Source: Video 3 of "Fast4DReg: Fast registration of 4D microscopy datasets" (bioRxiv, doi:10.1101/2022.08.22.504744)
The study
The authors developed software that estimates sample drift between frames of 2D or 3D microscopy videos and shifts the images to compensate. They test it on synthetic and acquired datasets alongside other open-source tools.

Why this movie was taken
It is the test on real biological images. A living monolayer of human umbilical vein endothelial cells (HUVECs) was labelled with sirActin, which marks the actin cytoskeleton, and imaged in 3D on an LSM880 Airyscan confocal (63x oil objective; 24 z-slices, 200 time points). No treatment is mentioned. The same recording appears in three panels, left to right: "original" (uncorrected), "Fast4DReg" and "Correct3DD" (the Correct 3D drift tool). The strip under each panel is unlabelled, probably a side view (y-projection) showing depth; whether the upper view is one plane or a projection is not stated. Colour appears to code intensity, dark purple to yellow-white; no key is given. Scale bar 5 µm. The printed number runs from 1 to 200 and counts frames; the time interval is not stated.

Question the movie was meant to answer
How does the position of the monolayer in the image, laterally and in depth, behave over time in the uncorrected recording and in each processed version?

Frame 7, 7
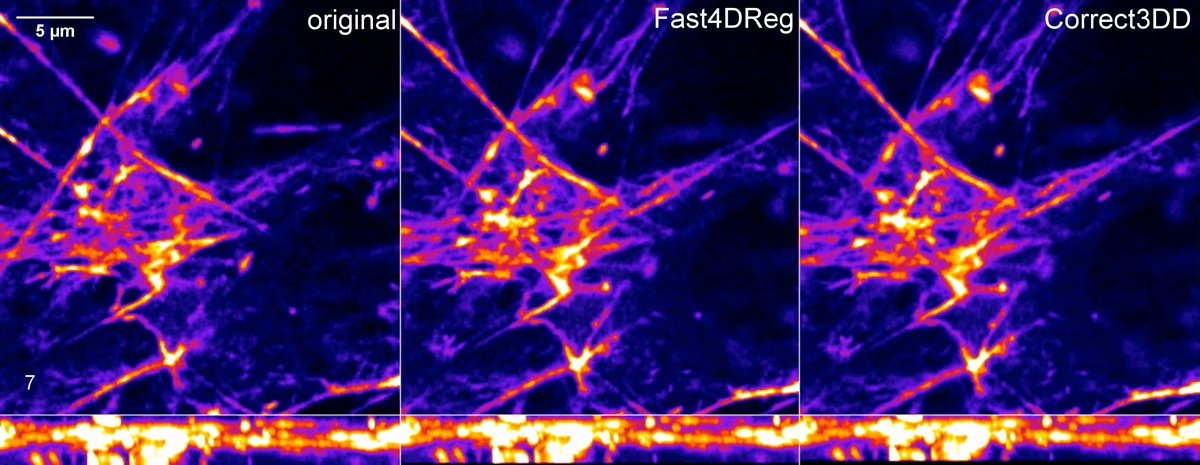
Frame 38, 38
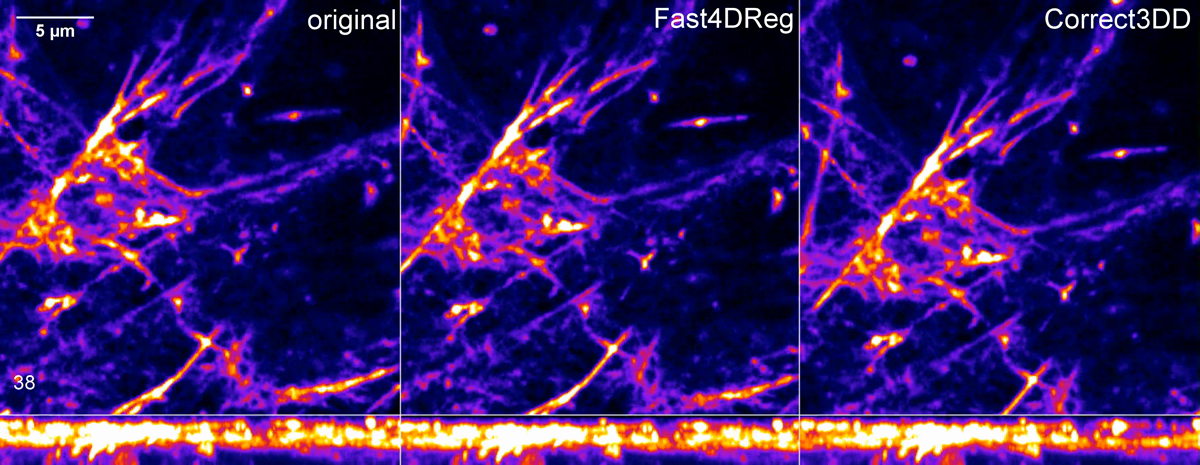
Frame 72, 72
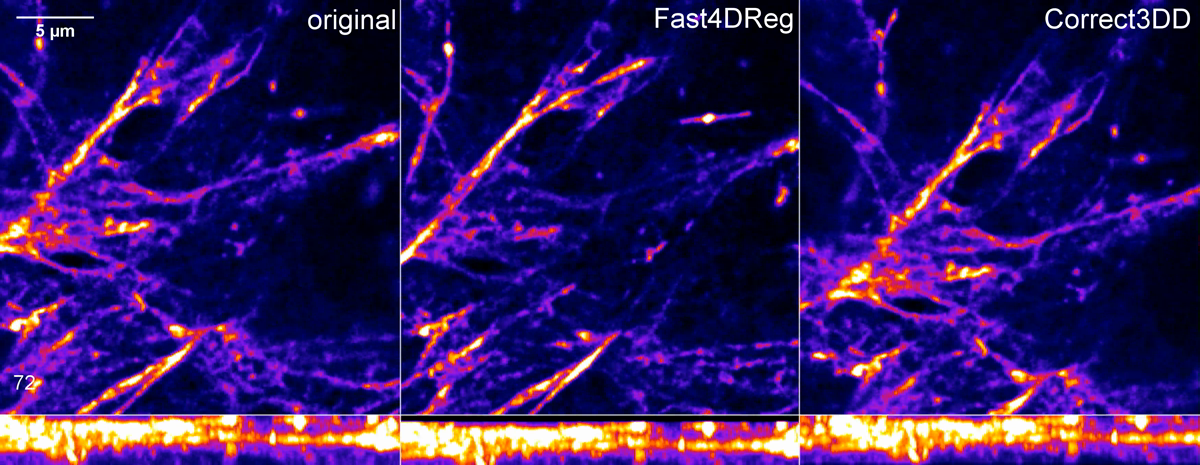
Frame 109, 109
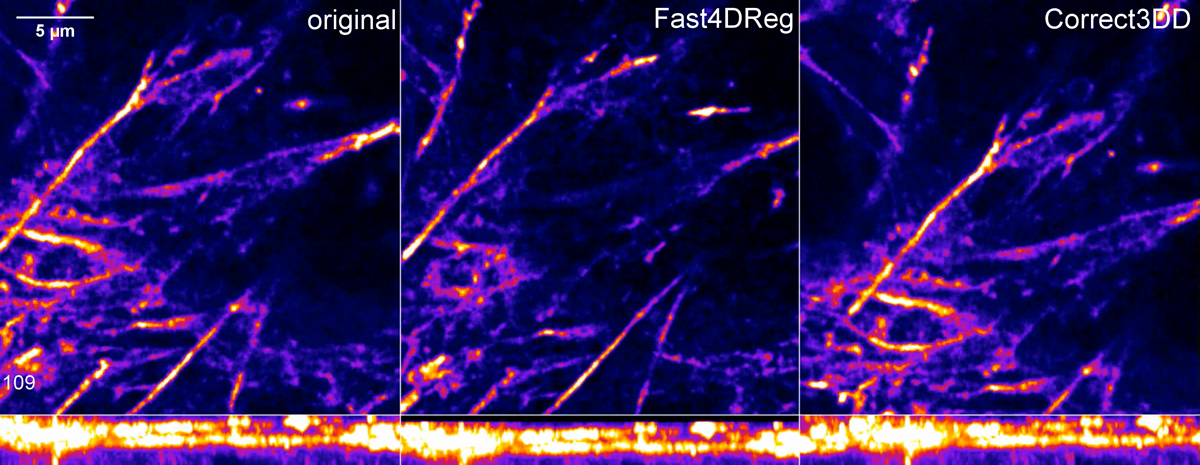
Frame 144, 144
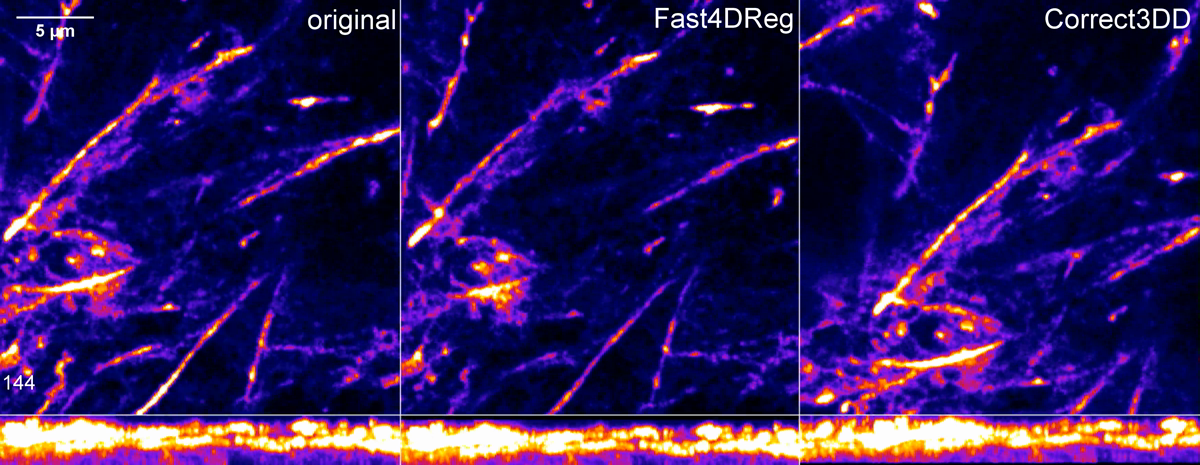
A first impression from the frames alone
A gap beside the cable's end seals and an opening reappears at the same site with a stronger rim. Frames: a dark lens-shaped gap lies next to the cable's end at about 69-80, is crossed by filaments and lost by about 91-97, and a rimmed opening occupies nearly the same place relative to the cable's end at 103-109. Inference: this may be a mechanically weak spot that opens again, for example where a cable adhesion concentrates tension or a junction is thin, with the second rim built on remains of the first. Known: endothelial gaps and tunnels can form, be resealed by actin-driven membrane, and reopen. The two gaps could also be unrelated, or look linked because the focal level changed.

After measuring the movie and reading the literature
Cell-layer gap seals, then an actin-rimmed hollow forms
At one site in a living blood-vessel cell layer, a small actin-free gap fills with actin at both depths that can be checked, and about 15 frames later a larger actin-rimmed hollow forms partly over the same spot, above a patchy actin floor; whether it is the same hole reopening cannot be told.

The evidence is one site, one sequence, in one recording. What would decide its meaning (a membrane or junction label, the raw stack, further sites) is not available here.

The reader saw a dark lens beside the end of an actin cable vanish and a rimmed opening appear in nearly the same place. Both are in the pixels. The lens is visible from about frame 64, sharpest at 69-78, crossed by filaments from 80-82 and gone by about 91. An actin bar forms at 95-101, and by 104-107 a lens-shaped rim encloses a new dark area.

Focus was the main worry. The paper says the stage jumped cyclically in depth and that the Correct 3D drift version sinks. The same fault supplies a test: the uncorrected panel sweeps about four to five slices every six frames or so. The first gap is dark at both extremes, 0.24-0.33 of local brightness above and 0.18-0.22 below, and both reach about local brightness or more by frames 90-95. It filled with actin; it did not just slip from view.

The second opening is larger, about 1 um away, and covers 49% of the first gap's footprint at a common threshold. Above, it is 88-100% dark. Below, the old gap's footprint is bright, 1.3-2.2 times local at 104-112, because an actin patch appeared there at 91-98, before the rim closed. Measured in its own footprint, however, the lower layer is only average, 0.8-1.2, with 4-35% of the area dark. The floor is patchy, so partial reopening is not excluded.

Is it the same place more than chance would give? Random placement gives P of 0.095 locally and 0.025 or less in wider windows, all chosen afterwards. Correcting for local flow was too unstable to help. A weak spot, tension, or a second rim built from the first are untested.

The likeliest account, inferred, is a small spontaneous endothelial gap or thin spot sealed by actin and still remodelling. The nearest opened paper describes gaps alternating with junctional lamellipodia under TNF-alpha; spontaneous gaps and their closure and actin cables around endothelial holes are also known. What is left as new is a detail at one site. Unrelated events or a podosome-like rosette remain possible.

I viewed all four figures of the paper and searched its text and PDF: none report this event. Its other movies cannot test it.

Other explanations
1. Gap 1 merely left the displayed plane. Against: filled at both depth extremes; Correct3DD shifted about 2 slices. For: the paper says that correction sinks. About 0.05. Depth does explain opening 2's stronger look in Correct3DD than in Fast4DReg.
2. True reopening of a weak spot. For: enclosed void found in two runs (cycles 64-76 and 107-120) with none at 82-101 (the detector misses the narrowed remnant at 82-89); small lower-plane pocket. Overlap is more than random placement in wide windows (P 0.025 and 0.008), but not in the tight local window (P 0.095); thresholds and windows were chosen afterwards. Against: lower gap-1 footprint filled and bright at 91-112; centre moved about 1 um. About 0.2.
3. Two unrelated events in an active region. For: n = 1, tight-window P 0.095, three other enclosed sites in the field. About 0.2.
4. Podosome-like rosette, or a dome/cup around unseen material. For: punctate lower patch at 105-112. Against: no marker or visible object. About 0.15.

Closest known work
Nearest: PMC12454053 (passages opened): intercellular gaps alternate with Arp2/3-driven junctional lamellipodia (gap/JAIL cycles). Same: a gap followed by local actin and more remodelling. Differs: TNF-alpha, junction label. Left as new: only the detail that, at one untreated site, a rimmed upper hollow followed sealing over a patchy lower actin layer.
PMC7815704 (passages opened): review; JAIL of 1-5 um close induced or spontaneous gaps. Same scale; no rimmed hollow in passages read.
PMC5490010 (passages opened): actomyosin cable around transcellular tunnels, lamellipodial closure. Differs: RhoA inhibition, larger; reopening described after laser cutting.
PMC6497229 (passages opened): spontaneous HUVEC gaps, mostly at vertices; no same-site recurrence in passages read.
PMC4737874 (passages opened): basolateral F-actin rings at leukocyte pores; cites ventral-lamellipodium healing (Martinelli 2013, not opened). Differs: leukocytes.
PMC8185649, PMC2845098: abstract openings only.

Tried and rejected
- Focus change as the cause of gap 1's loss: rejected.
- My first wording, a complete actin floor under opening 2: narrowed, since its own lower footprint is only average and 4-35% dark at 104-112.
- Random-placement overlap: P 0.095 (tight window), 0.025, 0.008 (wider); result depends on the window, so no claim.
- Local tissue-flow correction: the method recovers a known shift (3, -9), and the site drifts about -7 px per cycle until about frame 95 while control regions mostly move 0-5 px, but a tighter window gives +7 and +15 px after 88; too unstable to say whether both openings sit on the same material.
- Later low values: darkest point falls again near frame 141 in all panels, not explained.
- Repeated frames: none. Three panels are not replicates. Other movies unsuitable.
- Intensities are colour-map indices from an approximate Fire table (median mismatch 3.9); ratios are rough.

